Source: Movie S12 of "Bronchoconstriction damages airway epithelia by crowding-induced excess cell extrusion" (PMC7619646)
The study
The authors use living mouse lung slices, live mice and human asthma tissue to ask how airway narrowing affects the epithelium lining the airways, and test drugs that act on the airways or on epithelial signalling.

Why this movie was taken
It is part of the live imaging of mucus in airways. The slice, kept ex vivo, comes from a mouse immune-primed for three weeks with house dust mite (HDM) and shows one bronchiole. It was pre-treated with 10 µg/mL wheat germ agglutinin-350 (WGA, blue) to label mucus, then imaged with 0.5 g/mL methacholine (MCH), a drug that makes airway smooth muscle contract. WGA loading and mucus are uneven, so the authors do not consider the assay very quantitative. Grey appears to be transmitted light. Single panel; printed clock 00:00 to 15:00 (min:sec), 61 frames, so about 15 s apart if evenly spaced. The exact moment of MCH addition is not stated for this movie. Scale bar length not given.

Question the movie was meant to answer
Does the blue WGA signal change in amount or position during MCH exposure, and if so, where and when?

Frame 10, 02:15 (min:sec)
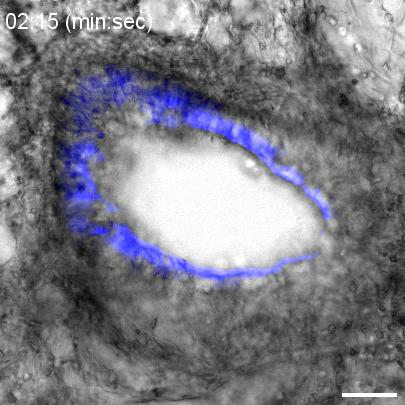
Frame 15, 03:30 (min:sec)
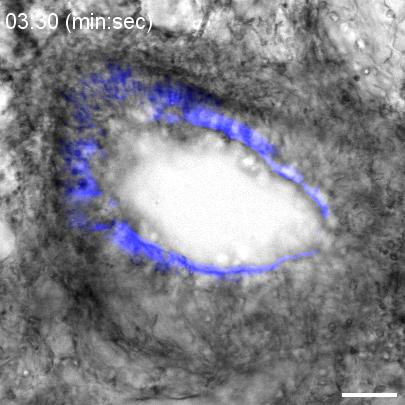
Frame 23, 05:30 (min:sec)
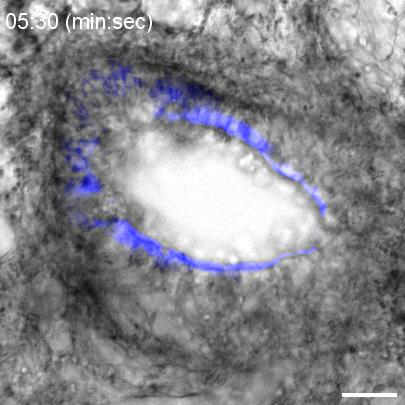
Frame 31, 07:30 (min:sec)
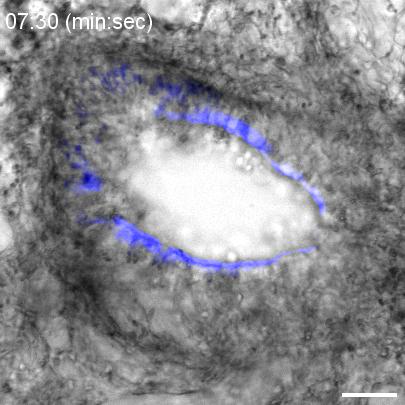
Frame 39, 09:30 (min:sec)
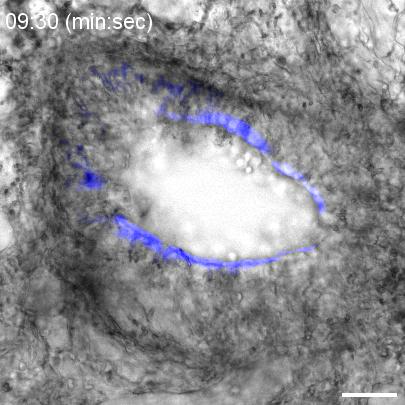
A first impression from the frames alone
The WGA line breaks next to the rounded-body cluster. Seen: a pair of round bodies at the start becomes a compact cluster by about frames 23-31. The upper WGA strip thins and then breaks beside it, with labelled wall persisting on both sides. The notes describe the cluster and the break separately, not their proximity. Inference: cells that lose their labelled surface may be the ones bulging or being extruded there. Alternatively, a local burst of unlabelled secretion lifted the glycocalyx away, or the wall tilts at this point. Companion movies mark similar bodies as extruding cells. This is one site, so chance proximity is possible.

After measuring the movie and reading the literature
Stain gap beside rounded bodies, link unproven
In one constricting mouse airway the mucus stain breaks at one spot beside a crowd of round bodies, but only one of the four stain gaps measured had consistently more bodies nearby than expected, so a link between the two is unproven.

Two things come first. The movie cannot say what the round bodies are or at what depth they lie, and the paper's Fig. 4 image could not be opened.

A methacholine-treated, allergen-primed airway was followed for 15 min with lectin label for mucus. The first reader saw the label line break next to round bodies and suggested that cells losing label may be those bulging out.

The break is real. It begins as a notch between a tall, strongly labelled stretch and a thin one, and is complete by about frames 32-38. After separate registration of upper and lower wall, this spot keeps 0.22 of its blue, the lowest of 37 wall bins (median 0.82). The whole image also fades to a third, and saturation does not explain the gap.

The bodies are real too, and crowd this gap: 5, 6 and 9 against 2.8, 2.7 and 3.7 expected at frames 35, 40 and 50. That counts against pure coincidence, but it is one site seen three times. Of four gaps, only this one is consistently enriched; two are consistently below expectation and one varies. A cluster of this size would touch some gap by chance in a third or more of positions. Around the wall, bodies are no closer to gaps than after shifting (p 0.29-0.40), and 82-90% face label; a 30% planted excess is detected in 85-95% of trials. The detector is noisy.

Order and position also fit poorly with bodies leaving the gap. A bright pair is there in frame 1 and most spots by frames 13-17, partly helped by improving focus. All five hand-picked cluster bodies at frame 40 face labelled wall beside the break. A rounded profile stays in the wall by the gap; that it is an emptied, retained cell is inference.

By eye, 0 of 2 other lectin movies show a clear match; brightfield movies cannot test it.

The source paper already reports lectin loss as secretion and round bodies as extruding cells; Fig. S5 shows mucus globules leaving the epithelium, Fig. S2 has no lectin, and the checklist adds nothing. The nearest other paper opened, PMC8346050, shows mucus release with constriction in fixed tissue. What is left is one unexplained adjacency.

Best reading, about 0.55: patchy label loss at a thin link, with a neighbouring cluster. Extrusion or a local secretion burst at this site remain possible. Membrane and nuclear dyes with z-stacks over many airways would decide.

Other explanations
1. Cells losing label there are the ones extruding, about 0.15. For: twofold local excess of bodies; source movies mark similar bodies as extruding cells. Against: pair precedes the break; bodies face labelled wall; 1 of 4 gaps only. Missing test: nuclei, membrane and z-stack, cannot be run here.
2. Local secretion burst makes some of the bodies, about 0.15. For: same local excess; PAS globules leave the epithelium after MCH (text). Against: darker cluster pixels carry almost no blue (90th percentile 2-5). Bright bodies saturate at 255, so label on them cannot be excluded; 99th percentiles of 82 and 38 at frames 21 and 38 may be strip label inside the box.
3. Wall tilt, focus or contraction, or bleaching with a display threshold, as sole cause, about 0.15. For: tissue shifts about 15 px and sharpens, SMovies 11 and 13 also fade. Against: flanks keep label and the loss is local. No no-drug bleaching control exists among the movies opened.

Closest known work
PMC7619646 (source, opened): nearest. Same events, WGA loss and extrusion under MCH; it does not compare them site by site in the parts read.
PMC8346050 (opened, passages): acute goblet-cell mucus release with airway constriction in OVA-sensitised mice, fixed sections; no live WGA gaps or extrusion.
PMC11070562 (opened, passages): goblet density after cholinergic stimulation and methacholine mechanics; no bodies or gaps in the passages read.
PMC7468155 and PMC10482390 (search abstracts only): WGA stains live human airway cilia; Piezo1-driven apical extrusion in Xenopus.
Left as new: only the adjacency of one gap and one cluster in one airway, unexplained.

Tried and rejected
Saturation hiding the break: rejected. Uniform fading alone: rejected, rank 1 of 37 bins. General enrichment of bodies at gaps: not found, radial and nearest-wall versions, p 0.19-0.44, with power check. Lower label opposite bodies: not found, except 1 of 5 radial tests at p 0.04 (frame 50), uncorrected; nearest-wall versions p 0.32-0.68. Against my reading: local body excess at this gap (5 vs 2.8, 6 vs 2.7, 9 vs 3.7), and at frame 40 four of five listed cluster windows touch a gap, though three overlap at this same site; at frames 35 and 50 three of five and five of six lie on intact label. Repeat in SMovies 11 and 13: none clear. SMovie 13 vacuole label falls 193 to 0-1 while deep label stays near 180; a different structure.

